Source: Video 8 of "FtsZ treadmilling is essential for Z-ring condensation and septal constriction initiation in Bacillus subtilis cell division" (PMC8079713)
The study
The authors film the division protein FtsZ in live Bacillus subtilis. FtsZ forms short filaments that move around the division site by treadmilling (growing at one end, shrinking at the other), and the study asks what this motion does at each stage of division.

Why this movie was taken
It tests a cell wall inhibitor added during imaging. Cells (strain SH130, FtsZ-GFP from the native locus, no flagella) stand upright in PDMS microholes under flowing medium, so the division ring is seen face-on. Grey level shows FtsZ-GFP. Two panels, apparently two separate rings; the full caption was not available. Medium is switched to one with penicillin G (PenG), which blocks cell wall synthases; the label "+PenG" marks treatment. The clock (min:s) runs from -01:50 to 01:59, about 1 frame per second, with zero presumably at drug arrival. Focus can be lost briefly during fluid exchange. Scale bar length not stated.

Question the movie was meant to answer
Does the movement of FtsZ around the ring differ before and after penicillin G arrives?

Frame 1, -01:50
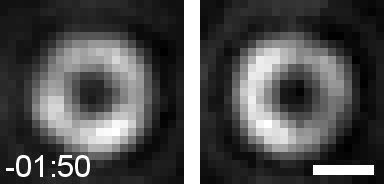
FtsZ, the bacterial relative of tubulin, has assembled into a closed ring around the division site in both cells, each seen end-on. From other work, FtsZ binds GTP and polymerises into short filaments held to the inner face of the membrane by anchors such as FtsA and SepF. Subunits join at one end and leave at the other, so a filament travels around the circumference although each subunit within it stays put. This treadmilling gathers filaments into a tight Z-ring and helps start constriction, while synthases including PBP2B and FtsW build the septal wall. Penicillin G inactivates the penicillin-binding proteins that crosslink this wall, so the switch tests whether FtsZ movement depends on wall synthesis.

The drug has not yet arrived. FtsZ-GFP lines the whole circumference but unevenly: one ring carries two dense patches along a fainter band, and the other is enriched along roughly half its perimeter. These patches are probably clusters of overlapping filaments, too closely packed to resolve singly. The FtsZ-poor centre shows that neither ring has closed, though one frame cannot tell whether they are constricting. It also cannot show treadmilling, which would appear as dense patches shifting around the ring over the coming seconds.

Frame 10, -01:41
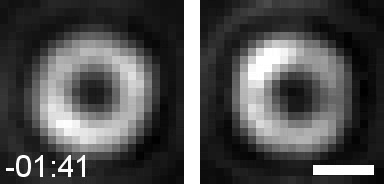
FtsZ is treadmilling in both cells before the drug arrives, as dense filament clusters shift around the rings within nine seconds. In the first ring, one cluster travels about a twelfth of the circumference, while FtsZ from a second patch advances a little toward it and fades, so two separate patches become one broad, dense arc. A fainter third cluster across the ring also advances. Opposing movement argues against the whole ring or cell rotating, and fits filaments of either polarity sharing one band. The converging filaments may bundle or simply overlap unresolved. If the ring is 0.7 to 0.8 µm across, the main cluster moves at about 20 nm per second, the tens of nanometres per second expected of treadmilling.

In the second ring, the long enriched arc separates into two clusters; one strengthens in place, while the other fades, spreads and drifts toward it over the last few seconds. Probably filaments gather at one site as they treadmill or disassemble from the other. Neither FtsZ-poor centre clearly narrows, so FtsZ rearranges much faster than any constriction.

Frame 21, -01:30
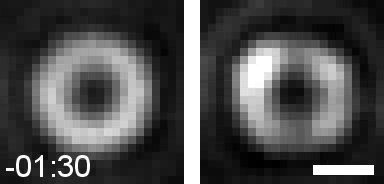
FtsZ keeps rearranging by treadmilling before the drug arrives, and the two rings now move toward opposite arrangements. In the first ring, the dense arc creeps along the circumference while the fainter cluster across from it travels to meet it. The arc then loses its peak within about six seconds, leaving FtsZ spread almost evenly. Its filaments probably disperse or shorten faster than they are replaced. Bleaching or lost focus is unlikely, because the ring stays sharp and the other cell keeps its bright cluster.

In the second ring, one end of the dense cluster withdraws while the cluster shifts away from it, as expected if subunits leave the trailing ends. A new cluster strengthens across the ring late in the interval, probably from filaments assembling or gathering there. FtsZ thins between them, leaving two unequal arcs joined by sparse stretches. Neither ring clearly narrows, so this turnover is the untreated baseline.

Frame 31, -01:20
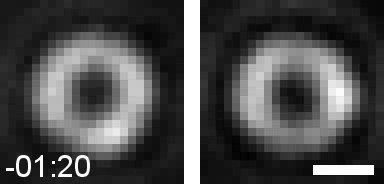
FtsZ shifts its densest site from one side of the second ring to the other within ten seconds, still without drug. The dominant cluster holds for about four seconds, then thins steadily until little more than a diffuse arc remains. Across the ring, two weaker patches close the gap between them and become one compact, dense cluster, consistent with filaments treadmilling toward each other and overlapping or bundling. The stretches between the two sides stay sparse, so the old cluster did not travel across. Its filaments probably shortened locally, and the freed subunits may have rejoined filaments elsewhere through the cytoplasm.

In the first ring, FtsZ leaves its even distribution within two seconds and concentrates at two sites about a third of the circumference apart: a dense arc and a weaker patch, both where the band was already slightly richer. The total around the ring barely changes, so FtsZ is redistributed by local assembly or gathering rather than revealed by focus. The weaker patch then fades, while the arc shortens from one end into a compact cluster, as expected if trailing ends lose subunits. Neither centre clearly narrows.

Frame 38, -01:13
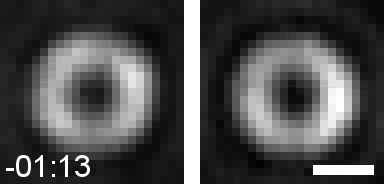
FtsZ in the second ring now travels from opposite sides toward the same sector, still before penicillin G arrives. The remnant of the formerly dominant cluster did not finish disassembling: its densest part slides about an eighth of the circumference in seven seconds, with FtsZ thinning behind it, as expected when filaments grow at the front and lose subunits at the rear. The dense cluster across the ring lengthens toward it. A weak patch ahead strengthens and becomes continuous with it, so the long arc probably combines local assembly with filament growth.

In the first ring, the compact cluster holds for about two seconds, then fades almost into the band within three, while a neighbouring site becomes the densest. FtsZ-poor stretches separate these sites, so filament shortening and assembly fit better than one cluster moving. Opposite the new peak, a broad arc resolves into two patches that move apart, probably filaments of opposite polarity. Neither ring visibly constricts.

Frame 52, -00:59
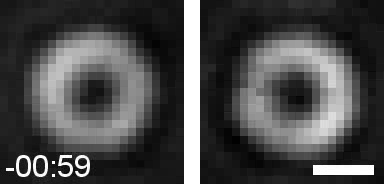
FtsZ in the second ring now treadmills outward from one dense site, still about a minute before the drug. Within five seconds its long arc resolves into two clusters that draw apart in opposite directions along the membrane while FtsZ thins between them, as expected if filaments of opposite polarity lose subunits at trailing ends that face each other. One cluster continues toward the older remnant, but that remnant fades first, so the convergence I described does not end in a merger.

In the first ring, the dominant cluster breaks up within about five seconds while a patch across the ring strengthens. The densest site there then jumps about a twelfth of the circumference within one second. That is several times faster than treadmilling could carry a filament, so new filaments probably assembled or gathered beside the old patch. It ends as a broad arc spanning much of both sites. Peaks dim in both rings, perhaps partly from bleaching or focus, but neither centre clearly narrows.

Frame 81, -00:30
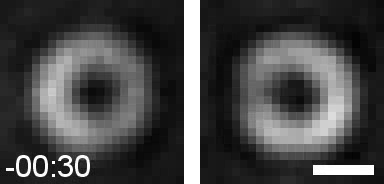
FtsZ in the second ring now treadmills mainly in one direction, still half a minute before penicillin G. The two clusters hold their places for about 14 seconds. Then the rear one advances along the membrane toward the other, covering roughly a fifth of the circumference in about nine seconds, while FtsZ thins behind it. Partway, a new peak appears ahead before the old one fades, so filament gain at the front probably adds to travel. FtsZ also builds up weakly beyond the leading cluster, and the two clusters join into a long arc. The rear cluster had earlier been drawing away from its neighbour. Since a filament's polarity sets its direction, this turn probably reflects a changing mix of filaments in the cluster rather than filaments reversing.

In the first ring, the broad arc condenses into one cluster within ten seconds, then shifts about a sixth of the circumference while its far side thins, at about 30 nm per second if the ring is 0.7 to 0.8 µm across. It circles opposite to the second ring's clusters, so a shared drift or the flow is unlikely to explain both. Neither centre clearly narrows: active FtsZ movement remains the untreated baseline.

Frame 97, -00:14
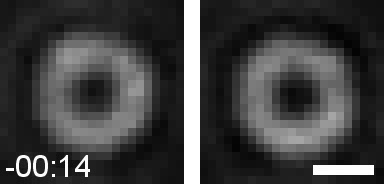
FtsZ in the second ring gathers into one very dense cluster and then disperses, still before penicillin G arrives. Within five seconds the long arc shortens at its rear and concentrates near its leading part, so filaments probably pile up or bundle faster than they leave. The cluster then stays dense and almost in place, for about ten seconds in all. Over the last four it lengthens along the membrane and fades, ending as two weak patches with a thinner stretch between them, as expected if the packed filaments treadmill apart or disassemble.

In the first ring, the dominant cluster loses its peak within five seconds as it parts into two weak patches that draw away from each other, again fitting filaments of opposite polarity. One patch fades; the other persists about a sixth of the circumference from the old cluster. FtsZ also builds up slowly elsewhere in the ring into a small cluster. Fainter stretches separate it from the rest, so local assembly or gathering fits better than travel.

Both rings end dimmer and more even, partly perhaps from focus or bleaching. Neither visibly constricts, so this weakening of the clusters predates the drug.

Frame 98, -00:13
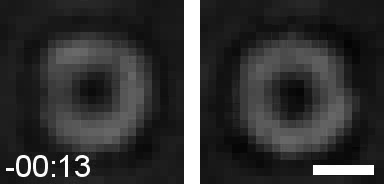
FtsZ probably keeps the same arrangement in both cells over this single second, still before penicillin G arrives. FtsZ-GFP dims by roughly a third around both rings at once, yet the first ring keeps its patches on opposite sides and the second keeps its two weak patches with the thinner stretch between them. Two separate cells are unlikely to lose filaments evenly and in the same second. In other work, FtsZ subunits in *B. subtilis* rings exchange over several seconds, so disassembly this fast is improbable. A slight focus or illumination change, perhaps as the medium is switched, explains the drop better.

At tens of nanometres per second, treadmilling would carry a filament too short a distance to resolve here, so the lack of clear cluster movement does not mean it has stopped. The FtsZ-poor centres remain open, with no sign of constriction. From here, cluster positions are a safer guide to FtsZ behaviour than overall brightness.

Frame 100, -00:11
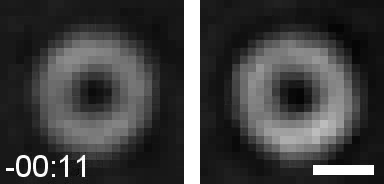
FtsZ is still assembled around the whole circumference in both cells as the medium change approaches. Within two seconds the first ring regains nearly its brightness before the dip and the second exceeds it, so the preceding dimming was not a loss of filaments. The second ring recovers faster than the first, which fits a focus shift affecting each cell differently better than a shared illumination change.

In the second ring, FtsZ is now densest in the stretch that had looked thin between the two weak patches, and a continuous arc extends from there toward one of them. Filaments may have grown or gathered into this gap, but at tens of nanometres per second they would probably fill only part of it. The separation I read as dispersal was therefore probably exaggerated by focus. The first ring's patches flatten into a more even band, which blur could also produce. Neither ring visibly constricts, and two seconds of changing focus cannot show whether treadmilling has altered.

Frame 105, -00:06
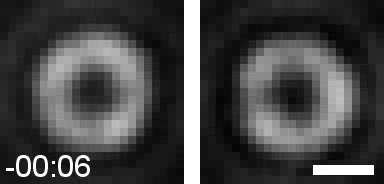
FtsZ is again visibly treadmilling in the second ring, six seconds before penicillin G is due. Its long dense arc parts into two clusters within about a second. They draw away from each other along the membrane while FtsZ thins between them, as expected if filaments of opposite polarity lose subunits at trailing ends that face each other. The stronger cluster covers roughly an eighth of the circumference in five seconds, several tens of nanometres per second at typical cell width. The other moves less far and weakens.

In the first ring, FtsZ-GFP brightens around the whole circumference within about two seconds and its patches reappear, supporting blur as the cause of the earlier evenness. Filaments on one side then probably gather or shorten, as a broad arc condenses into a compact cluster, while the opposite arc resolves into two weaker patches. A slight focus shift probably continues, but it would not carry clusters in opposite directions. Neither ring visibly constricts, so FtsZ movement persists into the final seconds of the untreated baseline.

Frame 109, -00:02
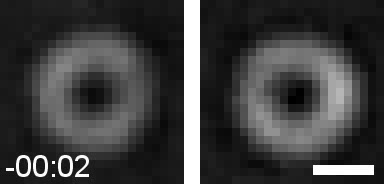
FtsZ filaments in the first ring lose their compact cluster within about two seconds, still before penicillin G is due. The cluster thins where it stands and no dense patch visibly leaves it, so local shortening or dispersal fits better than travel. Across the ring, the densest site passes from one of the two weaker patches to the other, probably through uneven filament gain and loss, although focus could exaggerate so quick a switch.

In the second ring, the stronger cluster stops advancing and stays dense for four seconds, while the weaker one also roughly keeps its place. Filaments there may be bundling or moving in opposing directions, so a stationary cluster need not mean that treadmilling has stopped.

FtsZ-GFP then dims around both rings within the last second, most strongly in the first. As before, a focus or illumination change during the medium switch explains this better than sudden disassembly. Neither ring visibly constricts, and the pause in the second ring cannot be attributed to the drug.

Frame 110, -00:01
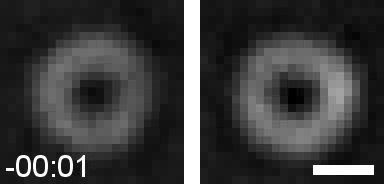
FtsZ keeps its overall arrangement in both cells over this last second before penicillin G is due. FtsZ-GFP dims slightly further around both rings, again more likely through focus or illumination during the medium switch than through filament loss. The second ring's dominant cluster stays in place, now for about five seconds, while its weaker cluster flattens into the neighbouring band. The first ring also becomes more even. Some filaments may be dispersing, but one second of treadmilling at tens of nanometres per second is too short to resolve, and slight blur would flatten weak clusters first.

Neither FtsZ-poor centre narrows. The untreated baseline is therefore FtsZ clusters that form, travel, split and fade, some within about 5 seconds and the most durable over about 30, with pauses of up to 15 seconds or so. A drug effect would have to outlast such pauses and the focus disturbance to be convincing.

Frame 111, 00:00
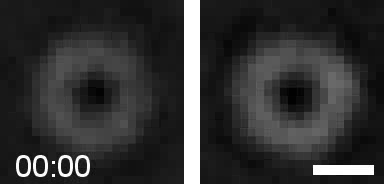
FtsZ still lines the whole division site in both cells as the clock reaches zero, the presumed moment of penicillin G arrival, although the "+PenG" label has not yet appeared. FtsZ-GFP dims again around both rings, by roughly a third, continuing the fall of the last two seconds. Because two separate cells fade together and around the whole circumference, defocus or an illumination change during fluid exchange remains likelier than filament disassembly.

The second ring's dominant cluster stays in the same sector, now for about six seconds, but stands out less from its neighbours. The first ring is nearly even. Blur would produce both changes, so neither shows that treadmilling has stopped.

A drug effect this early is also improbable. Penicillin G acts outside the membrane by covalently blocking the transpeptidase sites of penicillin-binding proteins, so it could reach cytoplasmic FtsZ only indirectly. Neither FtsZ-poor centre visibly narrows.

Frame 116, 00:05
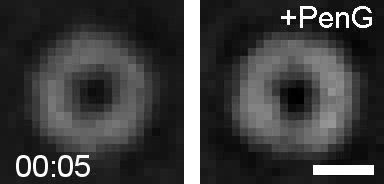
FtsZ remains assembled around both division sites in the first seconds of penicillin G treatment, with no sign that the drug dismantles either ring. FtsZ-GFP brightens around both circumferences over five seconds, at a similar pace in the two cells. This reverses the dimming before the switch, so recovering focus remains likelier than a burst of filament assembly in both cells at once.

In the second ring, the long-lived dominant cluster loses its sharp lead as FtsZ becomes dense to either side of it, forming a long arc. By the end, a site about an eighth of the circumference away is as dense as the original. Filaments may be treadmilling outward or gathering there, but returning focus could also reveal filaments already present. In the first ring, a dense patch re-emerges on one side and a weaker one about a quarter of the circumference away.

Neither centre clearly narrows. Cluster positions still change, but five seconds of shifting focus cannot show whether treadmilling speed has altered.

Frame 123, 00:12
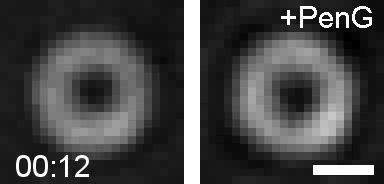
FtsZ keeps reorganising in both cells during the first 12 seconds of penicillin G, so the drug has not visibly frozen the filaments. In the second ring, the long arc condenses into one dense cluster near its former end, probably as filaments gather or bundle there while their neighbours shorten. A second cluster strengthens across the ring within two seconds, holds its place for about five, then fades by 00:12. It forms and disappears without travelling, so local assembly and disassembly, or gathering and dispersal, fit better than one filament's run.

In the first ring, FtsZ becomes almost even by ten seconds, then a patch strengthens away from the earlier dense side. This is too recent to distinguish assembly from flicker.

Both bands brighten and sharpen, as recovering focus would produce. Neither ring constricts. Continued rearrangement suggests that FtsZ does not need uninterrupted wall synthesis, but how fully penicillin G has acted by now is unknown.

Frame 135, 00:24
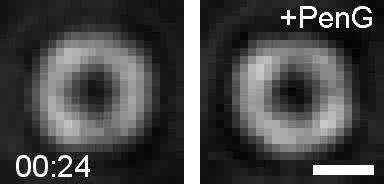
FtsZ is still treadmilling in both cells 24 seconds into penicillin G, most clearly in the first ring. The patch that had just strengthened there spreads into a broad arc by about 16 seconds, so it was more than flicker. The arc then splits into two clusters that draw apart along the membrane, each covering roughly a tenth of the circumference while FtsZ thins between them. This repeats the outward movement seen before the drug, and probably reflects filaments of opposite polarity. A third cluster strengthens farther around the ring within about two seconds and persists, probably through local assembly or gathering.

In the second ring, the dominant cluster densifies and creeps one way until about 19 seconds, then weakens as its densest part shifts back and FtsZ builds along the adjoining arc. Across the ring, another cluster builds up from about 15 seconds and largely keeps its place.

The clear movements correspond to tens of nanometres per second, within the untreated range, and opposite directions argue against drift. Neither ring visibly constricts. Treadmilling therefore probably does not depend on ongoing wall synthesis, although these frames do not show how completely synthesis is blocked.

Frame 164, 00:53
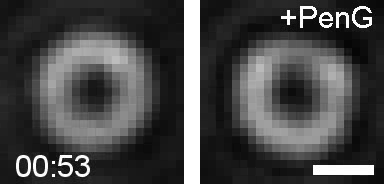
FtsZ filaments keep treadmilling in both cells nearly a minute into penicillin G. In the second ring, the cluster on one side spreads along the membrane after about 33 seconds, and its forward part becomes continuous with the dense cluster across the ring. A weaker patch remains or reforms behind it. The opposite cluster is still at its densest at about 42 seconds, then disperses within the next four, probably as its filaments shorten or treadmill apart. A new patch appears around 51 seconds in a previously sparse sector, too recent to separate assembly from flicker.

In the first ring, FtsZ becomes nearly even by 33 seconds, then gathers into a cluster that strengthens until about 50 seconds. From about 44 seconds it begins to advance smoothly along the membrane. An older patch moves by roughly an eighth of the circumference at the slow end of the untreated range, toward the cluster but in the opposite sense around the ring, which fits filaments of opposing polarity.

Clusters still form, move and disperse over baseline times, and neither ring visibly constricts. This strengthens the case that treadmilling continues without normal wall synthesis, assuming the drug has acted.

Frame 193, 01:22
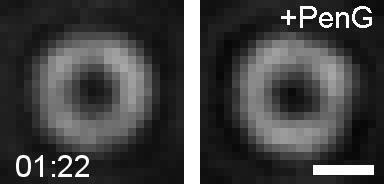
FtsZ makes its smoothest run of the movie so far in the first ring, more than a minute into penicillin G. The cluster gathered before 00:53 advances nearly a quarter of the circumference by 01:22, keeping one direction and an almost constant pace. It condenses briefly at about 01:03 and weakens at the end, while a new arc strengthens elsewhere. That is 15 to 20 nm per second if the ring is 0.7 to 0.8 µm across, close to the slower runs before the drug. So steady an advance is what filaments of one polarity treadmilling together should produce.

In the second ring, FtsZ turns over more than it travels. One cluster forms within five seconds and creeps about a twelfth of the circumference while fading by 01:15. A second stays in place for about 13 seconds, then disperses. A third patch fades within ten seconds. New patches then appear in other sectors within a few seconds, probably through local assembly or gathering.

Sustained travel makes a delayed arrest less likely, assuming the drug has acted. The different behaviour of neighbouring clusters argues against ring rotation. Neither centre clearly narrows, and the mild dimming may be bleaching or focus.

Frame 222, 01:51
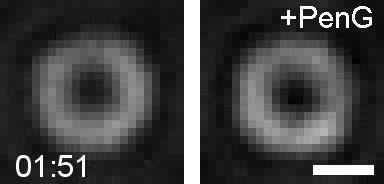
FtsZ is still treadmilling in both cells nearly two minutes into penicillin G. In the second ring, the long arc gives way to two clusters by about 01:36, one at its forward end and one newly strengthening, with thinner FtsZ between them. The first fades into a diffuse arc. The other densifies over about ten seconds, probably by local gathering or bundling, holds to about 01:49 and has just begun to weaken. The older dominant cluster across the ring creeps about a twentieth of the circumference, then disperses by about 01:44.

In the first ring, the densest site first shifts slightly one way, then from about 01:32 the opposite way, covering roughly a fifth of the circumference in 14 seconds. That is about 30 nm per second if the ring is 0.7 to 0.8 µm across. FtsZ also builds ahead of it, so filament gain probably contributes. The turnaround probably reflects a changing mix of filaments. The densest site then breaks up into a broad arc.

Neither centre clearly narrows. Speeds and cluster lifetimes still resemble the baseline, so FtsZ movement shows no obvious slowing, provided the drug has blocked wall synthesis.

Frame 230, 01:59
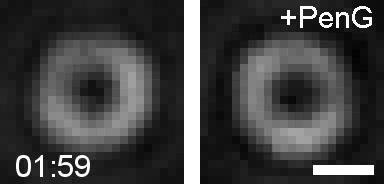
FtsZ is still treadmilling in both cells as the movie ends, two minutes into penicillin G. In the second ring, the densest site shifts about a tenth of the circumference, mostly within a single second, then holds for the rest of the interval. So quick a shift suggests that filament gain ahead adds to travel. A neighbouring arc thins at its rear and becomes denser farther along in the same direction.

In the first ring, FtsZ regains a distinct cluster within about three seconds, so the broad arc at 01:51 was not the start of a lasting dispersal. FtsZ then thins from one sector while a patch strengthens in the next, probably through local disassembly and assembly.

Neither centre visibly narrows. Overall, FtsZ movement shows no clear change after penicillin G, which suggests that treadmilling does not require ongoing wall synthesis. In *Staphylococcus aureus*, FtsZ likewise keeps its treadmilling speed when wall synthesis is blocked (PMC10994846), and in *B. subtilis* the septal synthases move independently of FtsZ (PMC10994842). Two rings cannot exclude a small change in speed, and the movie does not measure how fully synthesis was blocked.

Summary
FtsZ filaments, held to the membrane by anchors such as FtsA and SepF, gain subunits at one end and lose them at the other, so they travel around the division site without each subunit moving. In both cells, FtsZ-GFP formed a complete but uneven ring. From -01:50 to about -00:14, its clusters shifted, split, merged and faded, some within 5 seconds and others over about 30, sometimes pausing. Opposing movements argued against whole-ring rotation. Around the medium switch (-00:13 to about 00:10), both rings dimmed and recovered, more likely from focus or illumination than from disassembly; rings given solvent or an FtsZ inhibitor in the companion movies also dimmed near their switches. Under penicillin G, clusters separated by 00:24, one in the first ring advanced steadily by about a quarter of the circumference from 00:44 to 01:22, and clusters still shifted at 01:59. Much other change was local gain and loss rather than travel. Smooth runs took about 15 to 60 nm per second before the drug and 10 to 35 after it, if the rings are 0.7 to 0.8 µm across. Both rings dimmed gradually by about a third, probably largely from bleaching. Neither measurably constricted, but four minutes may be too short. The likely baseline is continuous treadmilling in rings that outlast their clusters.

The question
FtsZ movement does not clearly differ before and after penicillin G. Away from the focus disturbance, FtsZ patterns ten seconds apart were no more alike after the drug (correlation about 0.36 and 0.44 in the two rings) than before it (0.45 and 0.71), so nothing froze. In the companion movie with PC19 (apparently the FtsZ inhibitor PC190723), the same similarity rises from mostly below 0.5 to 0.8 or more in all four rings, which is what arrest looks like. The movie therefore argues clearly against arrest, but two rings with few clean runs cannot exclude a modest speed change. Frames from about -00:13 to 00:10 are unreliable. The movie does not show that wall synthesis was blocked, and its dose is not stated. In other *B. subtilis* work, excess penicillin G abolished the directed motion of the synthase PBP2B in cells imaged immediately afterwards (PMC10994842), so a block within this movie is plausible. If it occurred, treadmilling does not require ongoing synthesis, as reported in *S. aureus* (PMC10994846).

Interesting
FtsZ clusters sometimes appear to reverse, as in the first ring from about 01:32. The mix of filament polarities within a cluster may change rather than any filament reversing. I am moderately confident of the shift, less of its cause. Kymographs combined with single-molecule tracking of sparsely labelled FtsZ would test it.

FtsZ clusters sometimes stay dense in one place for about ten seconds or more, as in the second ring from -00:28 to -00:18 and, under the drug, from 00:59 to 01:12. Opposing filaments may bundle there, perhaps through crosslinkers such as ZapA or SepF. Confidence in the pauses is good, in the cause low. Cluster dwell times in crosslinker mutants would help.

FtsZ in the second ring was densest in the same ninth of the circumference in well over a third of the frames, in several separate episodes before and after the drug. Local anchors or septal wall machinery might favour assembly there, but the average excess is within what chance placement of clusters gives, and a slightly tilted cell could add to it. Confidence is low. Long recordings of many rings, compared with randomised positions and with labelled FtsA or PBP2B, would tell.

